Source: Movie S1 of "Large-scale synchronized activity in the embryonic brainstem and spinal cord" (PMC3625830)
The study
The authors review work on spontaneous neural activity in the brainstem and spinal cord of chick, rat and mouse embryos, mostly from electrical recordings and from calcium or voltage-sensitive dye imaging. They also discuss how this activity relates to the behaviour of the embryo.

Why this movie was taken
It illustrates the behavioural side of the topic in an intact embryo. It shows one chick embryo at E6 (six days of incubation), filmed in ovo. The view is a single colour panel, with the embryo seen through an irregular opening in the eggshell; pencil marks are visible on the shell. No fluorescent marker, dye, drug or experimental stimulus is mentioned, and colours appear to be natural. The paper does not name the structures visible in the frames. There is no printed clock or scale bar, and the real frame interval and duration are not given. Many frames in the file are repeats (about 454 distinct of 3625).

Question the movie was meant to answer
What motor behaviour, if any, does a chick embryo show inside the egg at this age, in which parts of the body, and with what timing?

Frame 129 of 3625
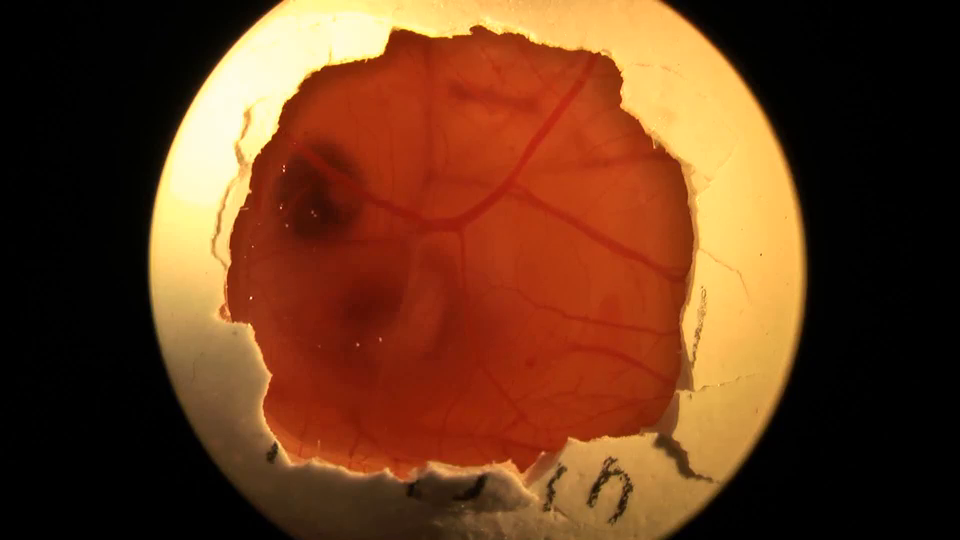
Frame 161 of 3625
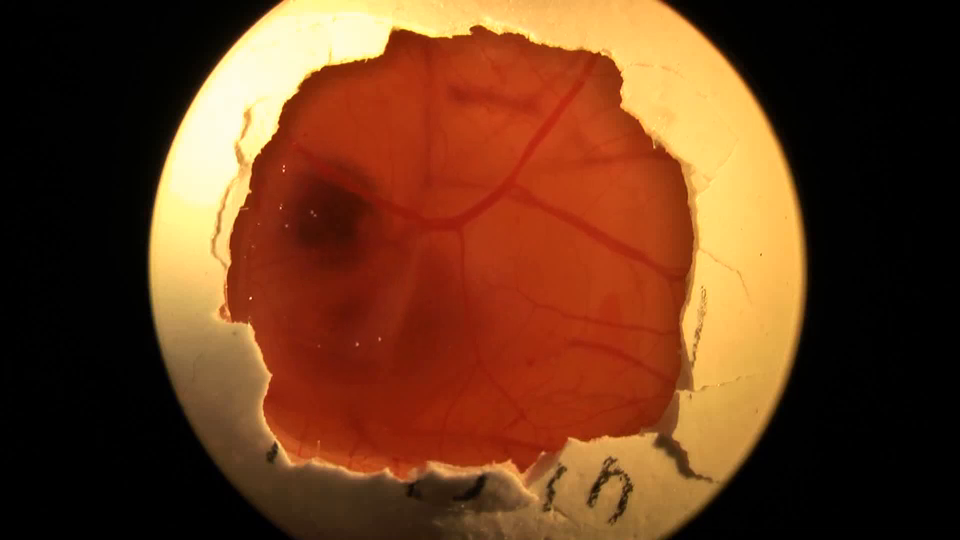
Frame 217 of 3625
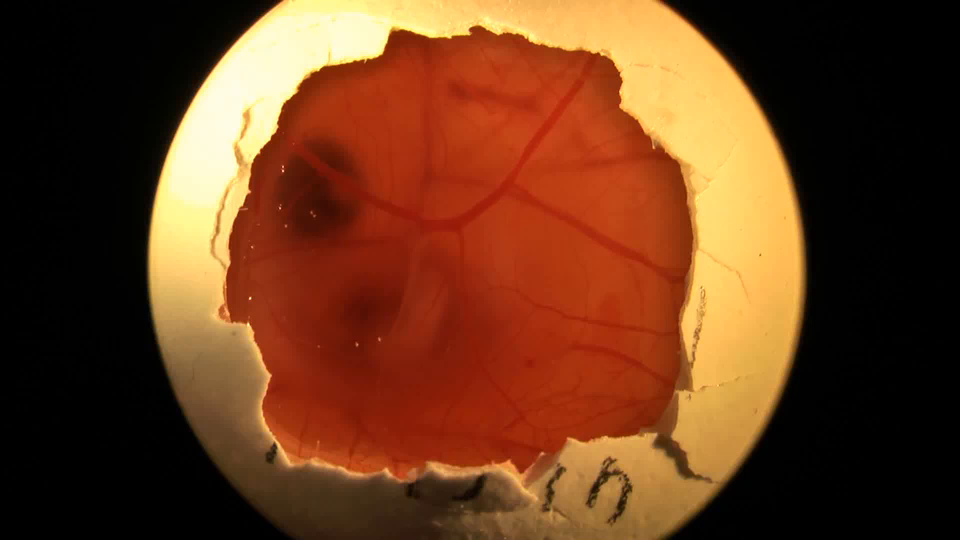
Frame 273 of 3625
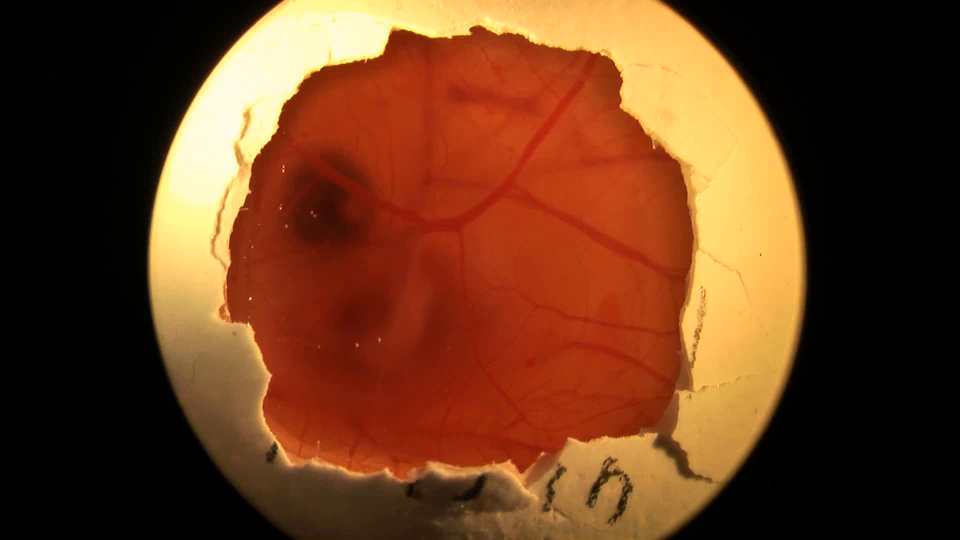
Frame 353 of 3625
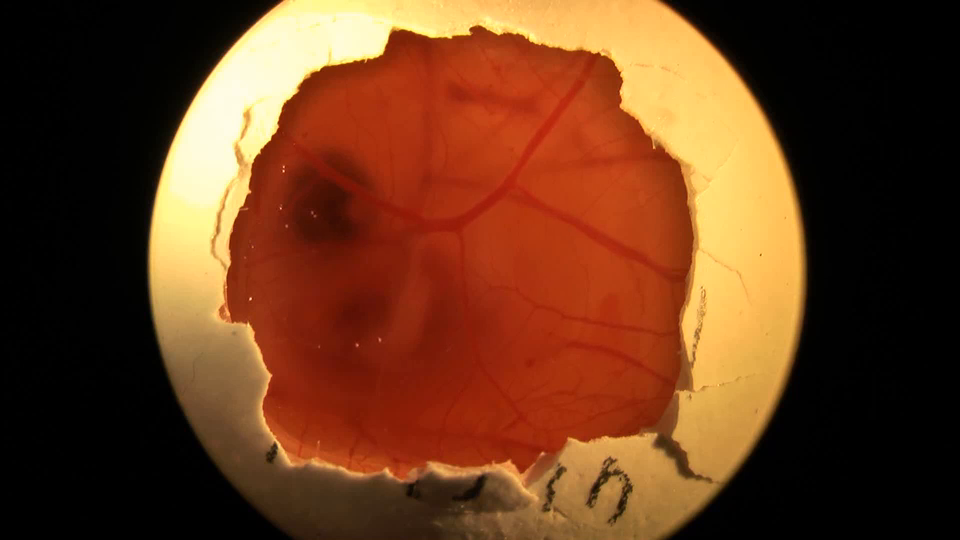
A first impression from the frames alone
Every bout opens in the same order: out, in past rest, out again. The notes find the same opening in all five bouts, and the sheets show samples of it (129, 161, 217; 1657, 1673, 1681; 2486, 2545; 3521, 3529). In bouts 2, 4 and 5 the embryo is back near rest before an abrupt inward step begins. Passive recoil should stop near rest. From other work, early embryonic movement is often described as random, and alternation of antagonists is thought to mature gradually. A fixed order and starting direction could mean that one side of the axial network always fires first. It could also mean a mechanical bias from posture, or an amniotic wave that always starts in the same place. The order is observed; the cause is inference.

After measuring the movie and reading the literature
Every chick movement bout starts the same way
In one six-day chick embryo filmed in the egg, all five bouts of movement began with the head swinging out, then in beyond its resting place, then out again, and the second swing looks driven rather than a passive recoil.

A six-day chick embryo lies still for long spells and then moves in short bouts. The first reader claimed that all five bouts open in the same order: head out toward the shell edge, in past rest, out again.

What cannot be tested comes first. There is one embryo, one movie, no clock, no nerve or muscle recording and no paralysis. Cause is therefore inferred.

The pixels bear the order out in 5 of 5 bouts. The pigmented eye, steady to about 0.3 px at rest, swings 7-25 px out, 10-16 px in beyond rest, and 10-30 px out again. Fixed brightness patches, needing no tracker, agree in 5 of 5; the pale band agrees in 4 of 5. Stage shifts are about 1 px and absent in the last two bouts. If the long first bout is split at its pauses, the count becomes 6 of 7, with one small inward start.

Is the inward swing a recoil? The movie holds its own control. After the opening swing the head passes rest by 10.2-15.7 px in 5 of 5. After six later outward swings, most of them larger, it passes pre-bout rest by at most 2.9 px. In bout 3 the head stalls short of rest before jerking inward, in bout 2 it slows and then speeds up, and the third swing exceeds the second in 4 of 5. Evidence the other way: the second swing is smaller than the first in 3 of 5, as in damped recoil, and two of the six later swings are followed by small inward movements, up to 6.3 px for the eye from its settled position and 9.7 px for the band. On balance I infer an active opposing force, most likely muscle. An amniotic push is less likely, because eye and band move oppositely and vessels shift only up to about 3 px, but it is not excluded.

The constant first direction is weaker. Five of five has a two-sided chance of 0.06 and six of seven 0.125; alternation fixes the rest. Posture or chance would do. The view cannot say which side contracts, or whether the bend is lateral or dorsoventral.

The source review cites left and right neck flexions and S-waves, so alternating bends are expected. None of its three figures shows this experiment, and it does not mention a fixed opening. Zebrafish coils also alternate, with fictive double coils described starting on either side. I found no report of a fixed first swing in early chick, but the classic papers were not reachable.

Verdict: the order is real in this embryo, active alternation is supported, one-sided neural initiation is not shown. It is a new detail of a known behaviour.

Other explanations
1. Passive elastic recoil makes the inward swing: about 7%. For: second swing smaller than first in 3 of 5 bouts. Against: six later out swings lack a comparable overshoot; stall or re-acceleration in bouts 2 and 3 and a larger third swing in 4 of 5.
2. Amniotic contraction starting from one place: about 15%. For: amnion muscle contracts near this age (established knowledge, no paper opened); constant direction; vessels shift up to about 3 px at some swings. Against: eye and band move oppositely while vessels move far less than the eye. The surface glints stay within 1 px, but they come from the outermost surface and do not test the amnion. Not excluded without paralysis.
3. Camera, egg or tracking artefact: under 2%. Shell shifts about 1 px and none in bouts 4-5; untracked brightness agrees.
4. For the constant first direction only: posture or mechanical bias about 50%; chance with five bouts about 30%; consistent side-first neural drive about 20%. These are judgements, not measurements.

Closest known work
Nearest: PMC3625830 (opened, the source review), which reports alternating left-right neck flexions and S-waves in chick by citing Hamburger and Balaban 1963 (original not opened). What is left as new: the swing-by-swing track, the same opening order in 5 of 5 bouts of one embryo, and the overshoot test.
PMC4179717 (opened in passages): zebrafish single and double coils on alternating sides, with a fictive double coil described beginning on either side. Differs: species, no fixed side.
PMC1855078 (opened in passages): chick E8-E11 spinal slices, most cycles begin ventrolaterally. Differs: older, in vitro, not behaviour.
PMC6505690 (opened in passages): chick movements start at E3.5 in the neck and spread by E4. Differs: tests paralysis on the spine.
PMC5295814 (opened in passages): human fetal spinal gene asymmetry and lateralised arm movement; bird head turning before hatch. Differs: no early chick bouts.
PMC2700958 and PMC3516530: seen in search results only, not opened; late chick leg patterns.

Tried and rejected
First eye segmentation script failed on a library argument, replaced. A zero-padded median baseline gave false eye drift at the ends of the file (+19 px at frame 29, +13 at 3592); replaced by per-bout resting baselines. Differences between neighbouring samples mostly reflect repeated frames and compression. A lead of band over eye of 0-1 samples was dropped as below the time resolution. Shifts at 1120-1590 and 1710-1870 are camera or stage shifts. Using fixed surface glints as evidence against an amniotic cause was dropped: they stay within 1 px but report only the outer surface. Ten searches found no direct report of first-swing direction in early chick; the Hamburger-era papers were not found there.

